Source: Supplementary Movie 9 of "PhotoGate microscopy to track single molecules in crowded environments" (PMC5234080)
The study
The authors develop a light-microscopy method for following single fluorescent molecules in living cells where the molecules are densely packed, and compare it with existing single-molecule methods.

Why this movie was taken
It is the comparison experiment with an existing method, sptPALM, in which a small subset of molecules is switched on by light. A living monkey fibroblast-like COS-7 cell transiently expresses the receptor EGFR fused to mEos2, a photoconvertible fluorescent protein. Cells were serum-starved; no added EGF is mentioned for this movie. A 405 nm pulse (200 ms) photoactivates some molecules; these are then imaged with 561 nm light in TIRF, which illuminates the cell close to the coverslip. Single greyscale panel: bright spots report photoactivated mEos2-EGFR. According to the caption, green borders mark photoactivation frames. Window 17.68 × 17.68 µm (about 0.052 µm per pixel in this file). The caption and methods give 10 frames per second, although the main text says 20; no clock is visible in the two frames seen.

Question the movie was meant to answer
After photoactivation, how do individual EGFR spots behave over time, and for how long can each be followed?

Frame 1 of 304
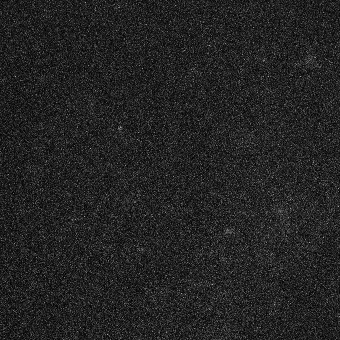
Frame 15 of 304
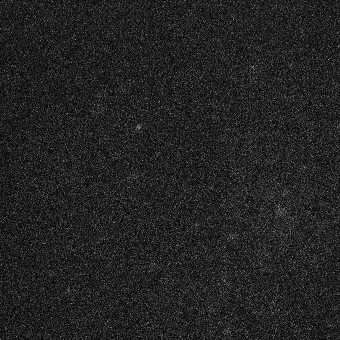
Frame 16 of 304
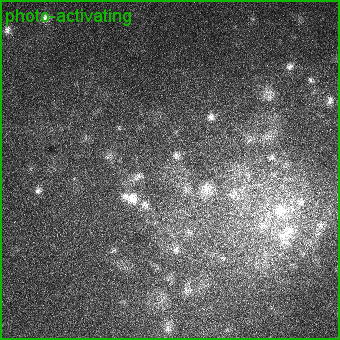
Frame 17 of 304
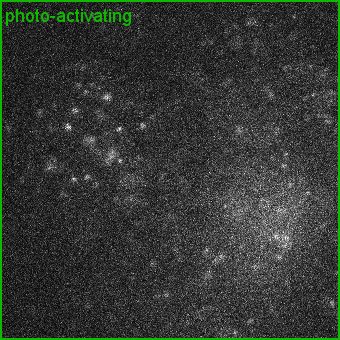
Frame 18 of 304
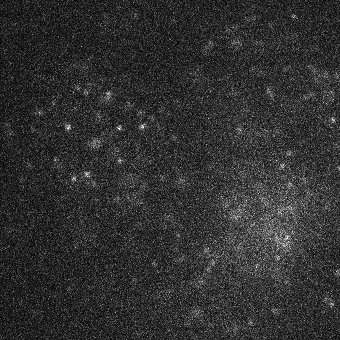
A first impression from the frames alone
An EGFR site stays put for about 24 s, then creeps, while other sites stay fixed. Seen: compact spots recur within about 0.2 µm of one place from before the pulse (frames 6-15) through 17-53, 78, 133-172 and 198-208. From about 248 the position shifts steadily the same way (252, 269, 280, 286), ending about 0.5-0.7 µm away at 304 if the last faint spot belongs. A second site in the patch repeats to within about 0.05 µm at 278-280, so stage drift does not explain it. Inference: a trap such as a coated structure, vesicle or actin-linked assembly may begin to move at roughly 0.1 µm/s. A late shift of a formerly fixed site argues against label stuck to glass there. Successive receptors at neighbouring places, or a slow single-receptor escape, remain possible.

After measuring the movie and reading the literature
One paused receptor spot creeps, then vanishes
At one place on one living cell where EGF-receptor spots light up again and again, one spot that had stayed nearly still for about two seconds crept about 0.36 µm in two seconds and then went dark; whether the place itself moved, or only that one receptor, cannot be told.

EGF receptors on a resting cell mostly diffuse, but some pause. The reader saw a place where receptor spots relight and thought that after about 24 s the place itself begins to creep. What cannot be tested comes first: there is no marker for coat, vesicle or actin, and only 1.6 s follow the event, so nothing here shows whether the place moved.

The evidence is one shift at one site in one cell. The recurrence is real: a spot is there before the light pulse (frames 6-15), and after frame 60 it relights in five periods, which 1 in 1500 random points in the patch equals. It is not a fixed point, though. Burst centres scatter over about 0.4 by 0.27 µm, beyond their errors, and a linked track in frames 18-74 had already shifted 0.24 µm.

The late shift is also real. A spot lit from 243 to 288 holds still until about 265, then travels 0.36 µm by 288, about 0.18 µm/s. Four slow reference spots shifted by a median of 0.2 px, so the stage did not carry it. Not every other spot was fixed: one crept 1.7 px the opposite way, and a mobile one at the edge moved the same way in x.

Is it one moving spot? Two to five fixed places lit in turn leave far more misfit than simulated data from such places (0 of 60 each). But BIC, which penalises a free position in every frame, prefers three to five places, and brightness dips at 272 and 281. I favour motion without calling it proved.

Is it directed? A random walk gives as large a shift in 0.4% of runs for the chosen window but 13% over the whole trace, and 33 tracks were screened. Directed motion is therefore not established. A second spot, at (207,294), also holds still and then creeps 0.18 µm another way, and one Movie 8 track pauses and shifts. Movie 2's pauses were frozen frames.

The best account is one receptor or small complex shifting slowly within, or out of, a transient confinement (about 55%); a moving trap is possible (about 20%).

The paper does not mention this site. It does report pausing and unidirectional EGFR spots and plots both in Supplementary Fig. 6. Switching between immobile and mobile states, with escape from coated pits, is published in PMC4648588. What remains is one measured example of known behaviour. A coat or endosome marker with a longer-lived dye on EGFR would decide it.

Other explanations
A. The trap (coat, vesicle, actin-linked patch) moves with the receptor: about 20%. For: noise-corrected MSD exponent about 1.5 for 266-288, slow steps, a faint spot beyond the end point. Against: no marker; site positions had already gone back and forth.
B. Slow Brownian wandering, no change of state: about 15%. For: over 245-288 a net shift this big has p=0.13. Against: p=0.004 for 268-288, a window chosen after seeing it; still-then-linear shape as good in 0.25-2.7% of simulated walks. Neither is corrected for the 33 tracks screened; a correction for 33 tracks would remove significance (inference).
C. Successive receptors at fixed nearby places: about 8%. For: BIC in a check, brightness dips at 272 and 281, wandering burst centres. Against: simulations in a check, and frame-by-frame intermediate positions in 269-275.
D. Stage drift, focus or registration: about 2%. Against: four slow references. For: one mobile spot moved the same way in x.
E. Label stuck to glass: very unlikely for the moving spot unless C holds; not excluded for some earlier bursts (inference).

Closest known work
Nearest: PMC4648588 (opened, passages): single EGFR switch between free, confined and immobile states of about 0.5-1 s; immobile ones gather in clathrin-coated pits without needing ligand and can escape. Same: pause, then renewed motion. What is left: one example, n=1, of a slow sideways creep at a place that relights; not stated in the passages read.
PMC5234080 (source, opened): pauses and unidirectional motion of GFP-EGFR in the same cell type; no recurrent site.
PMC10170156 (opened, passages): unliganded EGFR transiently confined in nanodomains; its introduction cites directed EGFR movement. 
PMC2518865 (opened, passages): virus particles on HeLa show confinement with slow drift and directed motion; other cargo. 
PMC2731173 (opened, passages): clathrin plaques stay put, then move inward, not sideways. 
PMC10250379 (abstract only): recurrent nanocluster hotspots. 
PMC7060040 (abstract only): KRas sptPALM, immobile domains within ~200 nm slower ones.

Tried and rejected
Drift: rejected. Common-mode jitter: rejected. Fixed places switching: disfavoured by mixing models and simulation, though BIC in a check goes the other way. Chance recurrence: rejected for this site. A neighbour count limited to tracks of 8 or more frames was too sparse and was replaced. Clock and scale-bar text contaminated the first search of Movies 2 and 8 and was masked. Movie 2 candidates were frozen frames. The detector first found the known case in the main movie (0.44 µm). MSD exponents of short tracks were too unstable to rank them. My earlier wording that other spots stayed within 0.1 px was too strong and is withdrawn.

